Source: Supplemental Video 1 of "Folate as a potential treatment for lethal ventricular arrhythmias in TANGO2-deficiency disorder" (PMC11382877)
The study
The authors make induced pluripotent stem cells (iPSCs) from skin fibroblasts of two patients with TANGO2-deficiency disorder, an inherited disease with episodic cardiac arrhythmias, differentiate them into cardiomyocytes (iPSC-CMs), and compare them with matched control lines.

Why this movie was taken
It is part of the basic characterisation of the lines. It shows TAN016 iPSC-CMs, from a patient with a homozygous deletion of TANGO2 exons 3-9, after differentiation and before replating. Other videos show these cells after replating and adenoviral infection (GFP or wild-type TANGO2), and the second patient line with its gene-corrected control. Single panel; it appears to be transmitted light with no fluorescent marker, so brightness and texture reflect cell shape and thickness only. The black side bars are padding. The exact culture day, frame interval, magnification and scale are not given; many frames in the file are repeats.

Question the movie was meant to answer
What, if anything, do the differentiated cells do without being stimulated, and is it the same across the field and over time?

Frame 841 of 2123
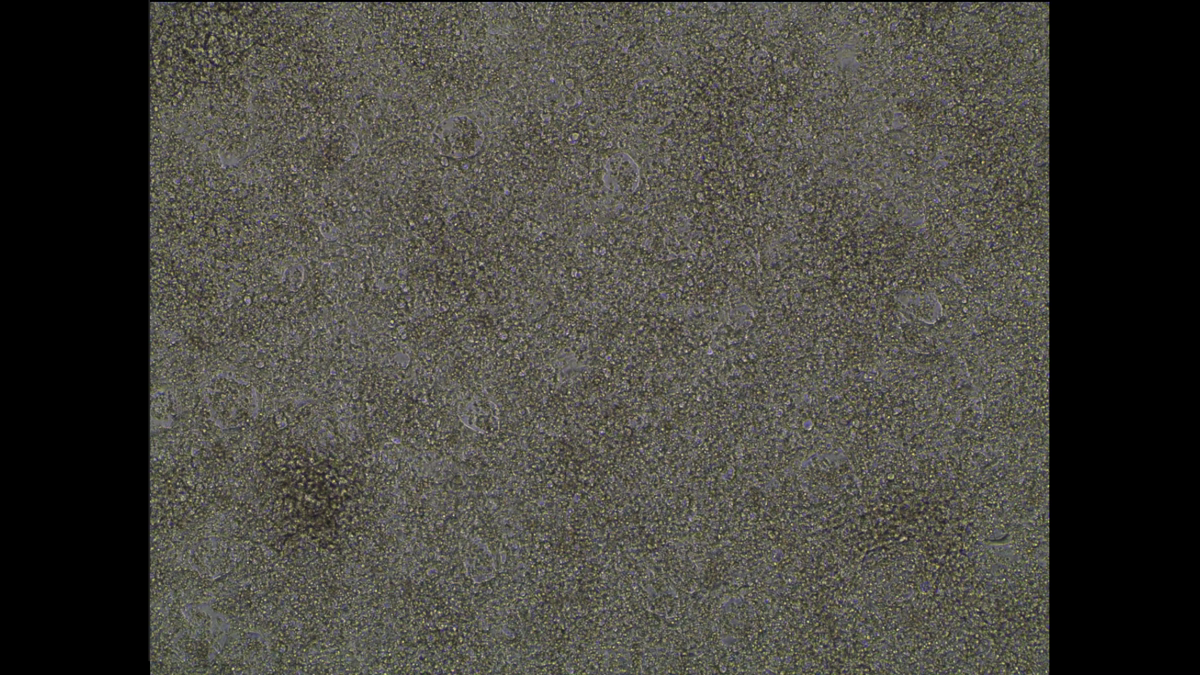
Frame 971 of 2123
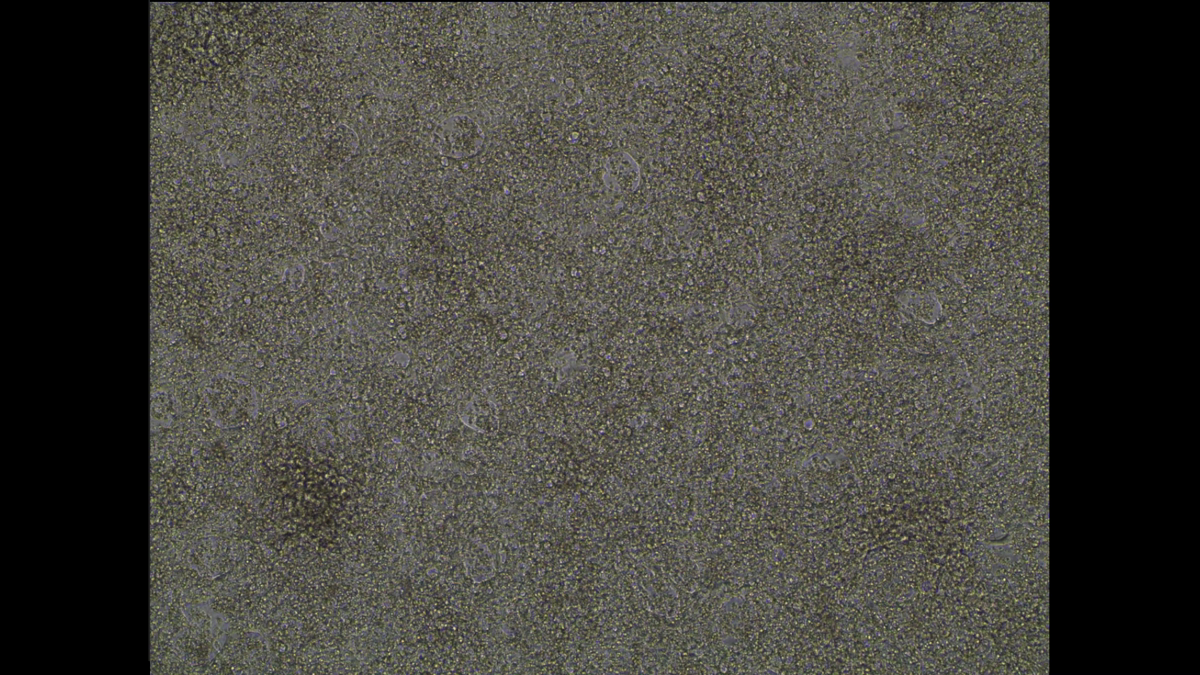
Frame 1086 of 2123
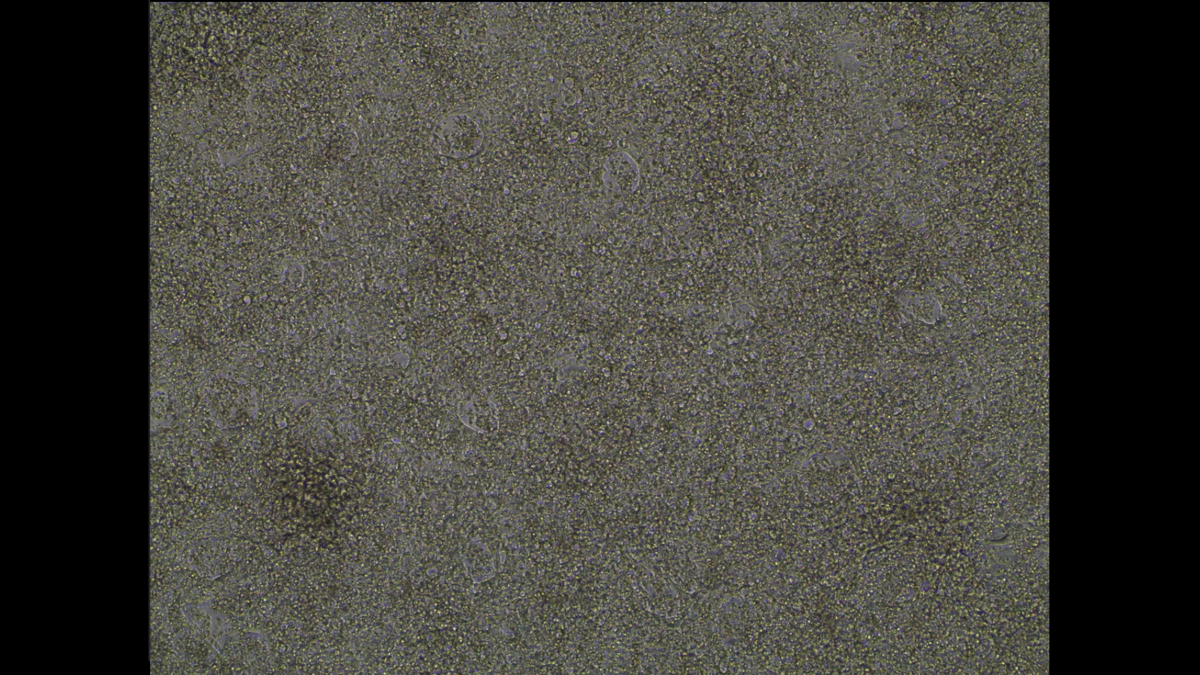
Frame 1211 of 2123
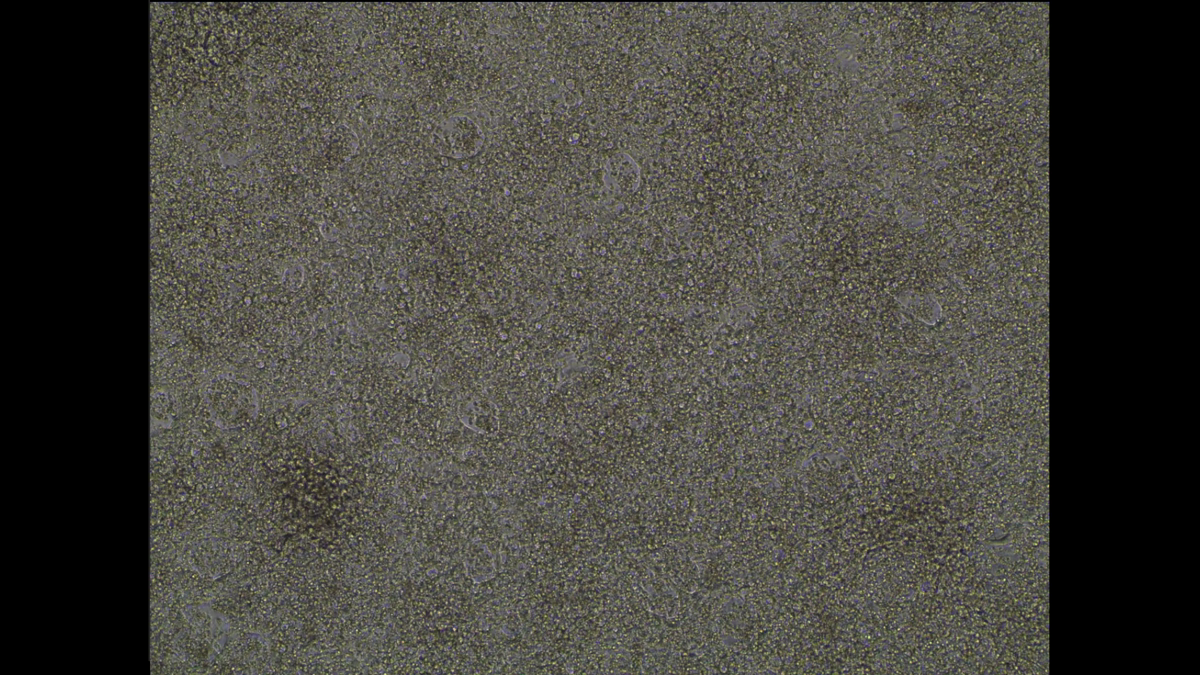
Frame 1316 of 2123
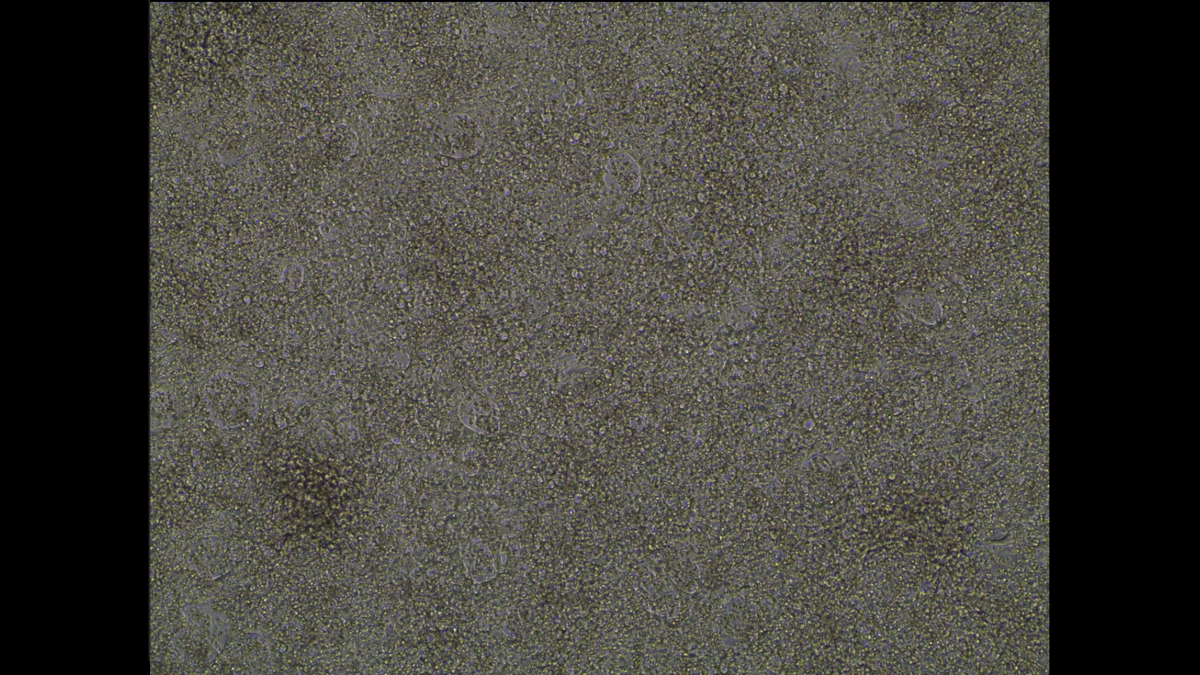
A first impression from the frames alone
Conduction looks very slow: one microscope field takes about a third of a beat cycle to cross. From the notes: orderly fronts take about 15-22 frames to cross, against a usual beat interval of about 56. This ratio needs no frame rate. Established knowledge: a well-coupled cardiac sheet usually activates a field where cell-scale texture is visible in a very small part of the cycle, so it looks almost synchronous. Inference: spread here is slow, perhaps from low sodium current, depolarised resting potential, sparse gap junctions, or a calcium-dependent rather than sodium-dependent upstroke. Slow spread shortens the wavelength and would let a whole reentry loop fit within one field. It could be the common cause behind the other events. No scale is given and there is no control, so TANGO2 loss cannot be blamed. Temperature and immaturity are alternatives.

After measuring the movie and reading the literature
Heartbeat waves cross unreplated cell sheets slowly
In three of three heart-cell sheets filmed before replating, contraction sweeps visibly across the microscope field, and because the one gene-corrected sheet does this too, the movies give no reason to blame the missing TANGO2 gene.

What cannot be tested comes first: no voltage signal, scale bar, frame rate or corrected TAN016 sheet exists in these files, so electrical conduction speed and its mechanism remain inferred.

The contraction front itself is seen. Near frame 1036 movement enters at lower right and leaves at upper left. Signals from these corners match (r 0.94) but are 13 file frames apart, as are lower right and lower left. The beat lasts 54 file frames, so this crossing takes about a quarter of a cycle. Over the movie, 21 of 30 scorable windows show a delay of 12-29 frames in this direction; 8 are reversed and one is near zero. Plane-like samples have a median of 0.40 cycles per width. "About a third of a cycle" is fair, but camera images come every 6.9 file frames, so a crossing is three images.

The other videos narrow the meaning. If TANGO2 loss were the main cause, the gene-corrected sheet should look more nearly simultaneous. In the one available it does not: corrected TAN002 has 1.16 cycles per width, TAN002 0.63. The corrected value rests on only 25% plane-like samples, though a fit-free local gradient gives 0.86, still above TAN016's 0.44, and gradients along rows keep the order. One movie per line cannot rank genotypes.

Replated cells move almost together across columns in 3 of 3 movies, so the method can detect near-synchrony. However, in 2 of 3 their rows lag top to bottom by 7-9 file frames. With no column trend and a size near one camera interval, row-by-row readout is the simplest cause; yet Video 2 lacks it, and unreplated movies do not corroborate it. If it is biological, replated sheets also spread slowly in one direction. I therefore do not claim that replating cures the slowness. The horizontal delay in the main movie is independent of this.

Speed is an estimate. The paper's beat rates point to about 60 file frames/s and rounded cells to about 1.3 um/px, giving about 0.4 cm/s, uncertain perhaps threefold, against 7-23 cm/s in opened papers. Contraction order can differ from voltage order, so slow conduction is likely, not proven. Sodium current, resting potential, coupling and calcium-led upstroke are all untested.

The parts of the paper read do not report or plot conduction. Nearest is PMC7511828, with calibrated, faster sheets. What is left as new is modest: slow spread in three unreplated sheets, including a corrected one, which argues against reading these waves as a patient-specific defect.

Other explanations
1. Fast voltage with staggered contraction onset (about 18%): for it, PMC7511828 found contraction order need not follow excitation order in spontaneous sheets. Against it, smooth fronts and delays reaching a quarter cycle. Needs voltage imaging; cannot be run here.
2. TANGO2 loss as main cause (about 4%): against it, the 1 of 1 corrected sheet has more cycles per width at nearly the same period. No matched TAN016 control; a partial contribution is not excluded.
3. Passive pulling (about 4%): elastic transmission should be nearly instantaneous (established knowledge); it can blur onsets.
4. Readout, compression or repeated frames as full cause (about 2%): a vertical skew exists in 2 of 3 replated movies, but horizontal delay remains and wave direction varies.
5. Aliasing of a very fast rhythm (about 2%): the main movie's beats rise and fall smoothly over about 8 images; least securely excluded in Video 6.

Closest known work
Nearest opened: PMC7511828 (passages): label-free motion plus field potentials in iPSC-CM sheets; 0.19-0.23 m/s at 44-66 days; spontaneous contraction order can differ from excitation. Same: contraction waves in iPSC-CM sheets. Differs: calibrated, paced speed, mature, far faster. New here: only an uncalibrated, much slower spread in 3 unreplated sheets including a corrected one.
PMC7844414 (passages): optical mapping, 11.4/9.1 cm/s control, 8.5/7.2 cm/s myotonic dystrophy. Same: disease-line conduction. Differs: calibrated, faster, slowing tied to disease.
PMC7210299 (passages): cells transferred at day 7 regain a syncytium after about a week; many samples heterogeneous. Same: propagation depends on culture handling. Differs: calcium dye, pacing; transfer disrupts conduction there.
PMC7031392 (passages): ring waves, model tying speed to sodium current. Differs: rings; no matching speed seen.
PMC12367991, PMC4585316 (search results only): slow conduction in SNTA1-deficient CMs and mixed strands.
PMC11382877 (source): none found.

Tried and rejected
Block optical flow: sub-pixel, mixed-sign motion, so difference energy was used. Replated movies were measured with deviation from a median image instead, so the two groups are not on an identical measure. Synchrony index: depends on rhythm and geometry. Plane-wave fit at threshold 0.8 found no samples in the corrected movie and crashed; redone at 0.7 and by region, a threshold lowered after that failure. Half-rise map is quantised by camera images and mislabels a few blocks. Texture autocorrelation could not compare magnification between preparations. Unreplated vertical gradients did not corroborate the readout skew.

